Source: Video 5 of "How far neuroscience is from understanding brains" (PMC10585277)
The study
A theory article on obstacles to understanding brains. It uses earlier recordings from the visual cortex of isoflurane-anaesthetised ferrets to discuss how activity changes in space and time together.

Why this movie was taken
To show spatial derivatives of the cortical signal (taken to be the voltage signal, as in the companion Video 1, which shows its temporal derivative) in visual areas 17, 18, 19 and 21. The stimulus is a stationary 3° × 3° square that appears at 0 ms and stays on for 250 ms. The view is a tilted 3D surface of the imaged cortex; height appears to follow colour. The colour bar runs from 0 (dark purple) through blue, green, yellow and red to white (5.78e-05; units not given). Three black lines divide the surface into four bands, probably the area borders; which band is which area is not labelled. The printed clock runs from t=0 to 183.5, taken as ms, about 0.6 ms per frame. The order of derivative, number of trials and spatial scale are not stated.

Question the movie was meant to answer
How do the spatial derivatives vary across these visual areas, and over time, after the square appears?

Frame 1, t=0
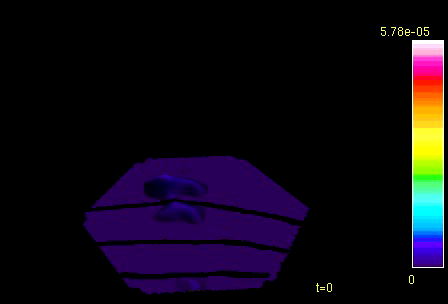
The system is the visual cortex of an anaesthetised ferret, where areas 17, 18, 19 and 21 lie side by side, each carrying a map of visual space. Normally the retina drives the thalamus, which excites areas 17 and 18 most directly, and the areas then exchange signals through feedforward, feedback and horizontal axons. A small square should therefore depolarise a local patch in each map. If the signal is dye-reported voltage, as assumed, it pools membrane potential over many neurons, mostly their dendrites in upper layers, rather than spikes. Its spatial derivative asks where neighbouring cortex differs: uniformly active and uniformly quiet tissue would both read near zero, while the edge of an active patch would read high.

At t=0 the square has only just appeared, and the cortex is nearly uniform, with almost the whole surface flat near zero. Weak gradients form two patches flanking the border of the largest end band, with a fainter trace in the narrow band at the opposite end. Retinal and thalamic delays take tens of milliseconds in mammals, so these are unlikely to be evoked; ongoing activity, noise or temporal smoothing are possible sources, and video compression may shape their blocky edges.

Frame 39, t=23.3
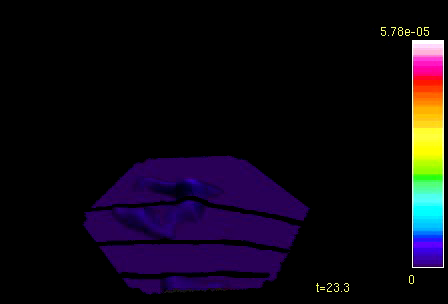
The cortex still seems to be in its pre-response state, with weak activity being rearranged rather than a clear evoked patch appearing. All gradients stay near the bottom of the scale, and the third band remains flat. In earlier ferret recordings with small squares, upper-layer firing in areas 17 and 18 peaks near 42 ms and the dye-reported voltage near 72 ms (PMC2441438), so retinal and thalamic delays could cover most or all of this interval.

The pattern does change, however. In the band beside the largest one, the gradient holds its place until about 10 ms, then extends along the band and by 23.3 opens into an angled ridge with a weaker interior. That could be the edge of a faintly depolarised or hyperpolarised domain; the gradient's size cannot say which. Across the border, the patch narrows and its strongest part shifts along the band, while the far end band's trace broadens. Such smooth evolution could be slowly drifting synaptic activity, filtered noise, or the earliest thalamic input; this interval alone does not decide between them.

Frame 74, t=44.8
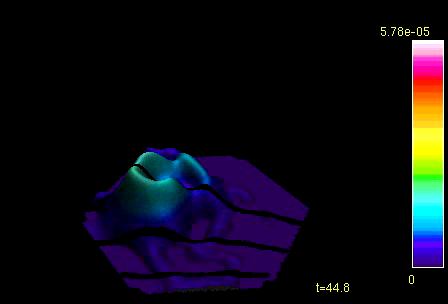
The cortex now mounts what is very probably its evoked response. Gradients strengthen slowly until about 34 ms, then climb steeply from about 37 ms to roughly a third of the scale by 44.8. This timing fits retinal and thalamic delays, followed by many neurons depolarising together through thalamic input and local recurrent excitation.

The steepest differences straddle the border between the largest band and its neighbour. Around 41 ms, a crest at one end and another farther along the border surround an interior that is still nearly flat, as expected if an active patch has a fairly even centre and sharp flanks. In ferrets, the 17/18 border represents the vertical meridian (PMC3691547), and this group's other maps place 17/18 and 19/21 at opposite ends of the imaged field (PMC5360108). The bands are therefore probably 17, 18, 19 and 21, counting from the largest, with a centrally placed square driving 17 and 18 together. By 44.8 the largest band's saddle has partly filled, while the third band carries only weak ridges from about 37 ms, perhaps early feedforward or spreading input.

The weak ridge and patch of 23.3 strengthen continuously into this response, so they may be its earliest stage, or temporal smoothing that carries the response backward.

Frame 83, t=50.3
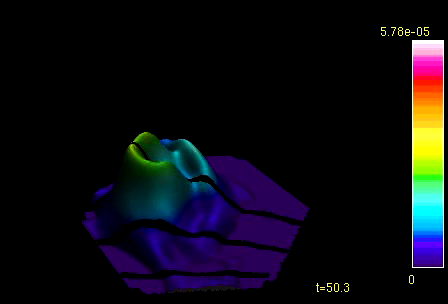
The cortex is amplifying its response mostly in place. At the presumed 17/18 border, the steepest gradients climb steadily from about a third to nearly half of the scale while their crests barely move, and a shallower trough persists between them. This fits one patch straddling the border, with neurons in its fairly even centre depolarising further while its surroundings lag. Continuing thalamic drive and local recurrent excitation probably sustain the rise, with inhibition perhaps limiting its spread.

Farther along the border, the crest in the largest band now closes into an oval around a weaker interior, but strengthens less. It may outline a second active focus, or a less active pocket within a larger response; gradient size cannot tell which.

The neighbouring band's flank also steepens and broadens toward the third band, whose ridges strengthen only slightly. That suggests weak lateral spread or early feedforward input; no comparably sharp patch has formed there yet.

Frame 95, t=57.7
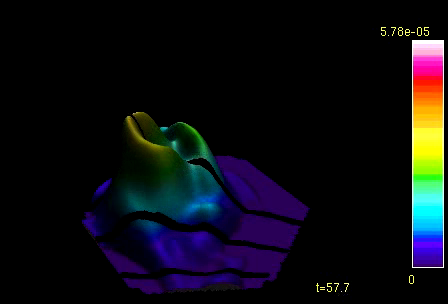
The cortex is still building its response at the presumed 17/18 border, and the active region is gaining new structure around its edge. The main crests steepen in place from nearly half to roughly 60% of the scale, with the trough between them still present. Because these crests mark the patch's flanks, their rise suggests that neurons inside are still depolarising faster than those outside, so excitation is still outpacing inhibition within the patch. The oval farther along the border strengthens too, from about 30% to over 40%, keeping its weaker interior.

The clearest new event is in the neighbouring band. From about 51.5, a short, steep ridge appears on its formerly shallow flank and grows largely in place, while the tissue between it and the main patch also steepens. Horizontal axons may be recruiting neurons outside the directly driven patch, with the ridge as the outer edge. A separate focus is also possible. A travelling front is less likely because the ridge barely moves outward.

The steep flank also reaches the third band's border, but that band's own gradients remain weak. This is no proof that it is silent: evenly depolarised cortex would look just as flat, and in a companion single-trial recording of a similar square, net excitation covers all the imaged areas by about 55-60 ms.

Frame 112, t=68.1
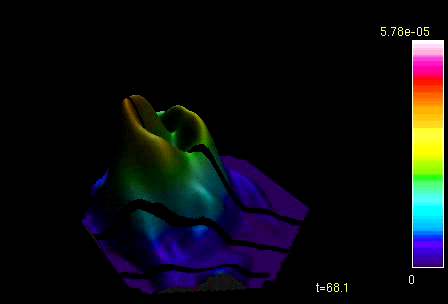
The cortex is extending its response beyond the first patch at the presumed 17/18 border, whose flanks still steepen in place. The main crest climbs from about 60% to just over 70% of the scale, apparently more slowly than before, perhaps because inhibition is catching up inside the patch. The oval reaches roughly half-scale while keeping its weaker interior.

In the neighbouring band, the trough inside the short ridge steepens from about 59 to 64, then the ridge lengthens obliquely toward the main crest and blends into its slope. This favours lateral recruitment of neurons bordering the driven patch over a separate focus: the once-even gap now forms part of a continuous slope. The outermost edge itself moves little after about 61, so recruitment seems to be filling in behind it.

The third band also begins to show gradients: from about 62, a steep tongue crosses its border beside the main crest, and by 68.1 the far end band's gradient grows near its outer edge. The tongue may be lateral spread or feedforward input. The end band's rise, with weaker gradients in between, fits feedforward drive better, although its earlier trace was already there.

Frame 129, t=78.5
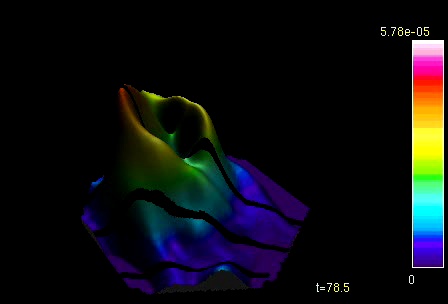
The cortex is now spreading its response along the presumed 17/18 border while its steepest flank grows only modestly, from just over 70% to the upper 70s of the scale. In the largest band, the once-shallow far rim climbs to well above half-scale and links the main crest to the oval. Joined rims around weaker interiors make two unrelated foci less likely: the main crest and the oval are probably opposite flanks of one broad depolarised domain, though the saddle between them shows it is not uniform.

In the neighbouring band, the short ridge loses its separate crest in a continuous slope to the border, and the slope's outer margin advances slightly along the band. Across the border, weak gradients beyond the oval strengthen, mainly after 75. Horizontal axons probably recruit these flanks, though slower thalamic input could contribute.

The third band's tongue deepens slightly, while the end band's local rise continues with weaker gradients between, still consistent with feedforward drive.

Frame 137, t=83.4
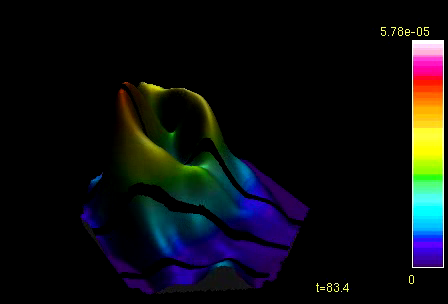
The cortex now puts more of its change into the margins of the response than into its steepest flank, whose crest barely rises, to about 80% of scale. On the neighbouring band's side, the low lip of the weak-gradient interior climbs from roughly a third to about 40% of scale and shifts slightly toward the third band. In the largest band, the far rim loses its dip and becomes more even. Together they outline the broad domain more completely, as expected if neurons inside are reaching similar depolarisation while its edge widens. With small squares, voltage at the square's own representation peaks near 72 ms on average (PMC2441438), so the interior may already be past its peak while its surroundings still depolarise, which would hold the main crest level. Horizontal axons probably contribute to the widening.

Gradients beyond the oval also strengthen, and the outer edge starts to move again on both sides of the border. In the third band, the tongue beside the main crest steepens and lengthens toward the end band, whose own rise grows only slightly. Weak gradients still separate them, so feedforward drive remains plausible, but a contribution from spread within the third band cannot be excluded.

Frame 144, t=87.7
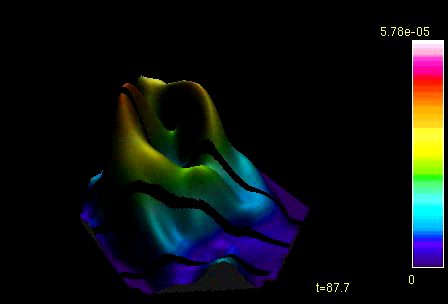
The cortex is now extending its response along the presumed 17/18 border in both areas together. Beyond the oval, gradients on the two sides rise from about 15-20% to about 30% of the scale and join across the border into a curved ridge. Its outer edge advances into formerly flat tissue. In the neighbouring band this edge had nearly stalled from about 61 to 76 ms, and now jumps roughly a seventh of the imaged width within about 6 ms.

This matched advance suggests depolarisation spreading along the shared vertical-meridian representation, into cortex mapping positions above or below the square. In other ferret recordings, net excitation from a small stimulus spreads sideways in all four areas (PMC5360108). Horizontal axons, and connections between matching points of the two areas, probably carry it; common slower thalamic input is an alternative. The sudden restart suggests a second bout of excitation: in the companion single-trial recording, net excitation at the 17/18 border stops by about 64 ms and returns at about 79-90 ms.

The main crest is no longer growing and eases slightly in the neighbouring band, while the largest band's rim climbs to about 70%. A falling crest could mean that surrounding neurons are catching up or that depolarisation inside the domain is waning. The third band's tongue lengthens slightly, and the end band barely changes.

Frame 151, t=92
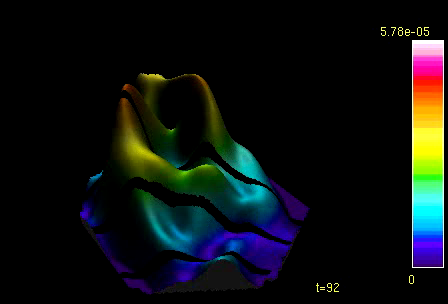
The cortex is now adding a distinct response near the border between the third and far end bands, while activity keeps spreading along the presumed 17/18 border. From about 88, a small gradient focus appears in the third band, just across from the end band's rise, and grows in place to roughly 15% of scale. A low-gradient arc separates it from the tongue, whose twin ridges sharpen. The arc could be a voltage low point where two depolarised domains meet, or a crest or plateau of depolarisation, since each has near-zero gradient. If these bands are areas 19 and 21, their shared border in ferrets again represents the vertical meridian (PMC3691547), so one central square could activate both sides by feedforward drive; that is the likelier source of a focus arising apart from the tongue.

Beyond the oval, the curved ridge climbs in the largest band from about 30% to the mid-30s and its outer edge advances more slowly, suggesting depolarisation building behind the edge. The neighbouring band's main crest eases further as the largest band's rim rises slightly, so the response is redistributing rather than collapsing.

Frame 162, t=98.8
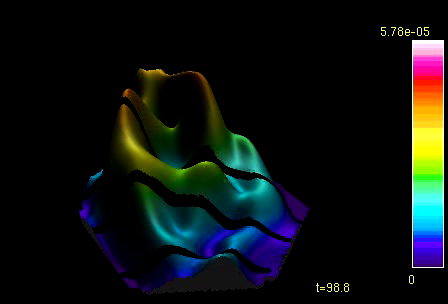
The cortex is now building a larger response in the third band while activity keeps spreading along the presumed 17/18 border. The third band's focus grows from a spot into an oblique ridge, lengthening from its end-band border toward the neighbouring band, mostly after about 94, and reaching roughly 20% of scale. The arc between it and the tongue stays low as both sides steepen, and the end band's gradient broadens toward the tongue. This still fits feedforward recruitment of areas 19 and 21, with local horizontal axons possibly lengthening the edge.

Beyond the oval, the largest band's ridge approaches 40% and a weaker hollow opens within it, as if neurons behind the edge are evening out. Its partner across the border rises less. The neighbouring band's main crest keeps easing while the largest band's rim climbs to the upper 70s, so the two areas no longer change in step.

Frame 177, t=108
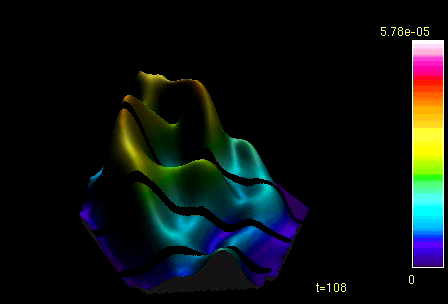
The cortex has now passed from building to easing its response along the presumed 17/18 border, not only at the original patch. The neighbouring band's main crest declines further, and the largest band's rim and oval, which had been climbing, now fall too, mostly after about 103, so the two areas again change together. The ridge beyond the oval also eases, from about 38% to about 34% of scale, and its outer edge stops advancing. The saddle between main crest and oval fills slightly, making the gradients more even. With the square still on, a shared phase of inhibition, synaptic depression or adaptation may be ending the onset response; surrounding neurons catching up would also lower these gradients. In the companion single-trial recording, net excitation is likewise absent from most of the cortex at about 105-110 ms.

In the third band, the tongue's inner ridge merges with its outer one into a forked crest by 108, while the end band's gradients grow modestly, consistent with continued feedforward drive.

Between these regions, the neighbouring band's lip shifts slightly back toward the 17/18 border as its outer slope weakens. In other recordings with moving stimuli, feedback from 19/21 reaches 17/18 between about 115 ms (this study's companion movie) and 150 ms (PMC3691547); no returning front is visible here.

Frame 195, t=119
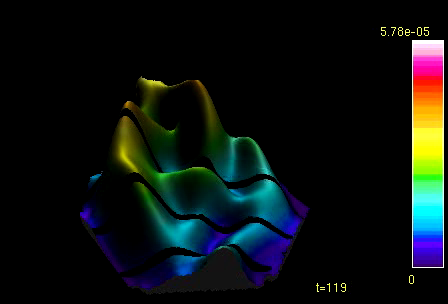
The cortex passes through a lull and then starts to build again farther along the presumed 17/18 border, while its original flank keeps easing. The main crest and the near end of the largest band's rim both decline, faster after about 115, and the neighbouring band's lip weakens more steadily to below 40% of scale. The oval stops falling at about 112, so the domain is not collapsing uniformly.

Beyond the oval, gradients finish their dip at about 112, then strengthen on both sides of the border. The largest band's ridge returns to nearly 40%, its outer crest steepening around the hollow. The surface as a whole changes least near 110 ms, as it did near 71 ms. This favours neurons there depolarising in renewed bouts, through horizontal or inter-area axons, while inhibition or adaptation reduces the voltage step at the main crest; an evening-out of voltage could also lower that crest.

In the third band, the forked crest merges further and the oblique ridge strengthens toward the neighbouring band late in the interval, while the low arc persists between them. Continued feedforward input fits, but feedback could also contribute to the 17/18 changes; no returning front shows which dominates.

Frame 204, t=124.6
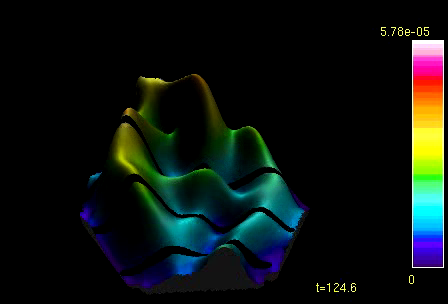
The cortex is now shifting its strongest changes away from the original patch and along the presumed 17/18 border, with the third band joining in. Beside that border, the main crest falls steadily in both areas, while the largest band's oval rises again and the ridge beyond it climbs from about 40% to nearly half-scale. Its partner across the border steepens too, and the neighbouring band's outer edge, stalled from about 99 to 115, again advances into formerly flat tissue. Continued rises so far out support lateral recruitment, and the loss at the main crest is probably local (inhibition, adaptation or evening-out), since a fading thalamic input should lower the whole domain. This third bout follows the second by about 40 ms, as in the companion single-trial recording, where net excitation returns at about 118-128 ms. Alternating recurrent excitation and inhibition could set that rhythm.

The third band's oblique ridge strengthens to about 30% and lines up across the border with the neighbouring band's ridge, giving one steep edge through three bands. Linked areas could be sharing excitation at matching map positions, through feedforward or feedback axons; the simultaneous rise does not show which leads.

The low arc, flat until now, starts to fill, so the tongue and oblique ridge are less clearly separate.

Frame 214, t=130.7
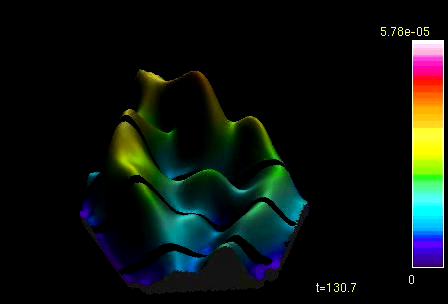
The cortex is now strengthening its response farther along the presumed 17/18 border, and the decline of its original flank is no longer shared by both areas. Beyond the oval, the largest band's ridge climbs steadily to just over half-scale, its partner in the neighbouring band to roughly 40%, and the third band's oblique ridge to the mid-30s. All three rise together and mostly in place, while the neighbouring band's outer corner steepens from near zero. The leading edge there now meets the limit of the imaged cortex, so any further spread goes unseen. This fits depolarisation deepening behind the edge, with reciprocal inter-area excitation and horizontal axons plausible carriers, though falling voltage outside it would also steepen the edge.

Near the original patch, the largest band's far rim recovers and the oval rises slightly, while the neighbouring band's main crest barely changes and its inner flank softens. Irreversible adaptation or depression is therefore a poor explanation for the earlier loss there; renewed recurrent or feedback excitation, or shifting inhibition, fits better.

The third band's low arc keeps filling, so its tongue and oblique ridge are becoming parts of one sloping region.

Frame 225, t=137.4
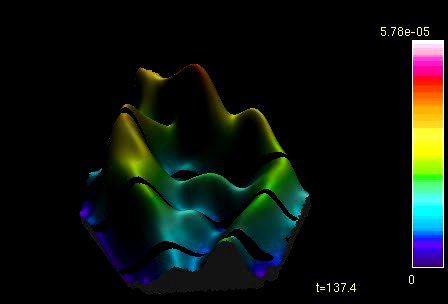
The cortex is now strengthening its response in all four bands at once, and the main crest has begun to recover. At the 17/18 border, the neighbouring band's main crest climbs from about 60% to the mid-60s of the scale, mostly after about 135. It joins the largest band's rim, whose peak on the oval's side rises to about 80%, now the steepest gradient in the field. The largest band's ridge beyond the oval has been climbing steadily since before this late gain and now approaches 60%. Its partner across the border passes 40%, the third band's oblique ridge approaches 40%, and the end band's gradient also steepens.

With the square unchanged, this order suggests renewed recurrent excitation, probably with feedback or horizontal input helping to re-steepen the original flank. With moving bars, feedback from 19/21 arrives at 17/18 by about 150 ms (PMC3691547), so the timing allows it, but no returning front is visible. A shared ongoing fluctuation could also raise all areas together, and surrounding voltage falling would steepen the same edges.

Not everything rises: the neighbouring band's lip weakens slightly, and the low valley leading inward from the oblique ridge stays low. The areas are therefore re-engaging specific edges rather than scaling up one uniform pattern.

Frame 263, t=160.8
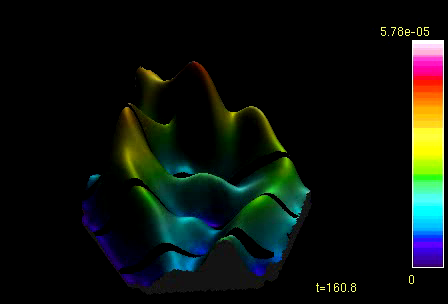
The cortex has moved from re-engagement to a near-steady state, holding strong edges while its interior becomes more even. At the presumed 17/18 border, the largest band's rim and the ridge beyond the oval peak around 141-145, the rim slightly above 80% of scale, then stay close to that level. With the square still on, continued thalamic and recurrent excitation may now be roughly balanced by inhibition.

Inside, the valley leading inward from the oblique ridge deepens gradually, reaching near zero at the border between the neighbouring and third bands by 160.8. Part of the third band beside the tongue also loses gradient, while the end band's ridge holds. Horizontal and inter-area axons could be equalising voltage there, although a local peak or trough would look similar. A trough is a real possibility: with 250-ms squares, mean voltage at the square's representation falls below the blank level between its ON and OFF responses (PMC2441438).

Late on, the neighbouring band's main crest steepens to about 70% and lies closer to the 17/18 border, while the third band's oblique ridge barely changes. The areas are again diverging, which argues against one shared fluctuation controlling them all.

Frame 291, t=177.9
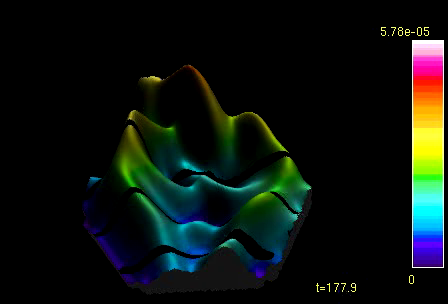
The cortex now leaves its brief plateau, losing voltage differences fastest at the main crest of the presumed 17/18 patch while its farther edge persists. The neighbouring band's main crest falls from about 70% to about 60% of the scale, reversing its late rise, and its lip sinks to roughly 30%. The largest band's far rim and the ridge beyond the oval ease only slightly, as does the end band, while the third band's tongue weakens more clearly.

With the square still on, inhibition, adaptation or synaptic depression may be outweighing excitation inside this flank; voltage evening out across it would look the same. The near-zero strip between the neighbouring and third bands widens toward the main crest, which gives some support to evening-out there. It does not show whether the even tissue is depolarised or below its resting level.

The oblique ridge and its partner in the neighbouring band barely change. Horizontal and reciprocal inter-area excitation could be sustaining this edge, so the decline is not a uniform loss of drive.

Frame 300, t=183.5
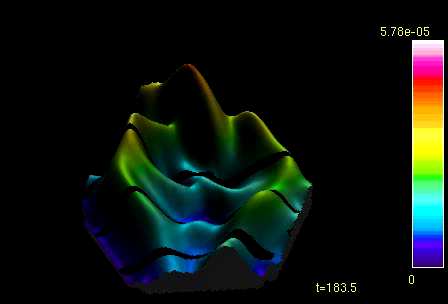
The cortex is confining its decline to one flank of the presumed 17/18 domain while the rest of the response holds. The neighbouring band's main crest keeps falling, to just under 60% of scale, and the largest band loses most gradient on the shoulder of its rim that lies next to this crest. The rim's own peak, the oval and the ridge beyond it barely change, while the third band's tongue stops weakening and its oblique ridge rises very slightly.

With the square still on, a general loss of thalamic drive is therefore unlikely. Local inhibition or adaptation could be lowering voltage inside this flank, although neighbouring neurons catching up would flatten it too. Horizontal and inter-area excitation probably help sustain the other edges.

The movie ends about 66 ms before the square disappears, so it cannot show how the areas respond to its removal. Within this window, the steepest gradients stay near the 17/18 border, while strong edges later extend along it and into the other bands.

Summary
The retina drives areas 17 and 18 through the thalamus, and these areas exchange signals with 19 and 21. If the signal is dye-reported voltage, high gradients mark where neighbouring cortex differs in depolarisation, so crests are the flanks of active domains and their even interiors read low. The cortex stays nearly uniform at t=0, and weak gradients shift until about 34 ms. From 37 ms they climb steeply at the presumed 17/18 border, very probably the evoked response. The main crest peaks near 80% of scale at about 83 ms, while the domain widens around low-gradient interiors.

The third band shows gradients from about 62 ms, and a separate focus appears beside the end band at 88 ms. The domain's edge extends along the 17/18 border in steps, fastest around 83-92 and 115-131 ms, probably through horizontal and inter-area axons; between these steps, around 103-112 ms, the crests and outer ridge ease together. The main crest recovers from about 131 to 163 ms, and the largest band's rim reaches the movie's steepest gradient near 145 ms. The main crest then weakens again with the square still on, perhaps through inhibition or adaptation, while farther edges persist to 183.5 ms.

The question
The movie answers this partly. The gradients change from nearly flat (t=0) to steep around the 17/18 border (68.1), then extend along that border and into the other two bands (92, 130.7). By 183.5 all four bands carry gradients: steepest in the largest band, weakest toward the outer corners. Many crests grow in place, the outer edge advances in steps until it meets the limit of the imaged cortex near 131 ms, and the bands do not always rise and fall together. The bands are unlabelled, but a companion caption lists 17, 18, 19 and 21 in this order. Derivative order, trial number and spatial scale are not given. Gradient size also cannot distinguish depolarisation from hyperpolarisation, or a peak from a trough; a trough is plausible late on, because voltage at a 250-ms square's representation falls below the blank level between ON and OFF responses (PMC2441438). The underlying voltage and direction of signalling remain unresolved.

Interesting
First, the response changes in bouts. Change is fastest near 52, 85 and 125 ms and slowest near 71 and 110 ms, and the outer edge advances mainly in the later two bouts. In the companion single-trial recording of a similar square, net excitation at the 17/18 border comes at about 45-50, 83-88 and 118-128 ms. Alternating recurrent excitation and inhibition, at roughly 25-30 cycles per second, could drive stepwise lateral recruitment. I am moderately confident of the timing here, less of the mechanism; single-trial repeats, blank trials and local block of inhibition would test it.

Second, the third band gains a focus at about 88 ms, separated from the earlier tongue by a low-gradient arc. Feedforward drive could start this focus independently of local spread. My confidence is low to moderate, since the arc could be a peak, plateau or trough. Raw voltage maps and cooling of 17/18 would help.

Third, from about 115 to 127 ms the outer edge steepens while the main crest weakens; the crest then recovers from about 131 ms, after the outer ridges begin rising. Recurrent or feedback excitation could re-engage it, and feedback reaches 17/18 by about 150 ms with moving bars (PMC3691547), but no returning front is visible. An ongoing fluctuation is possible; confidence is low. Optogenetic suppression of 19/21 could separate these.

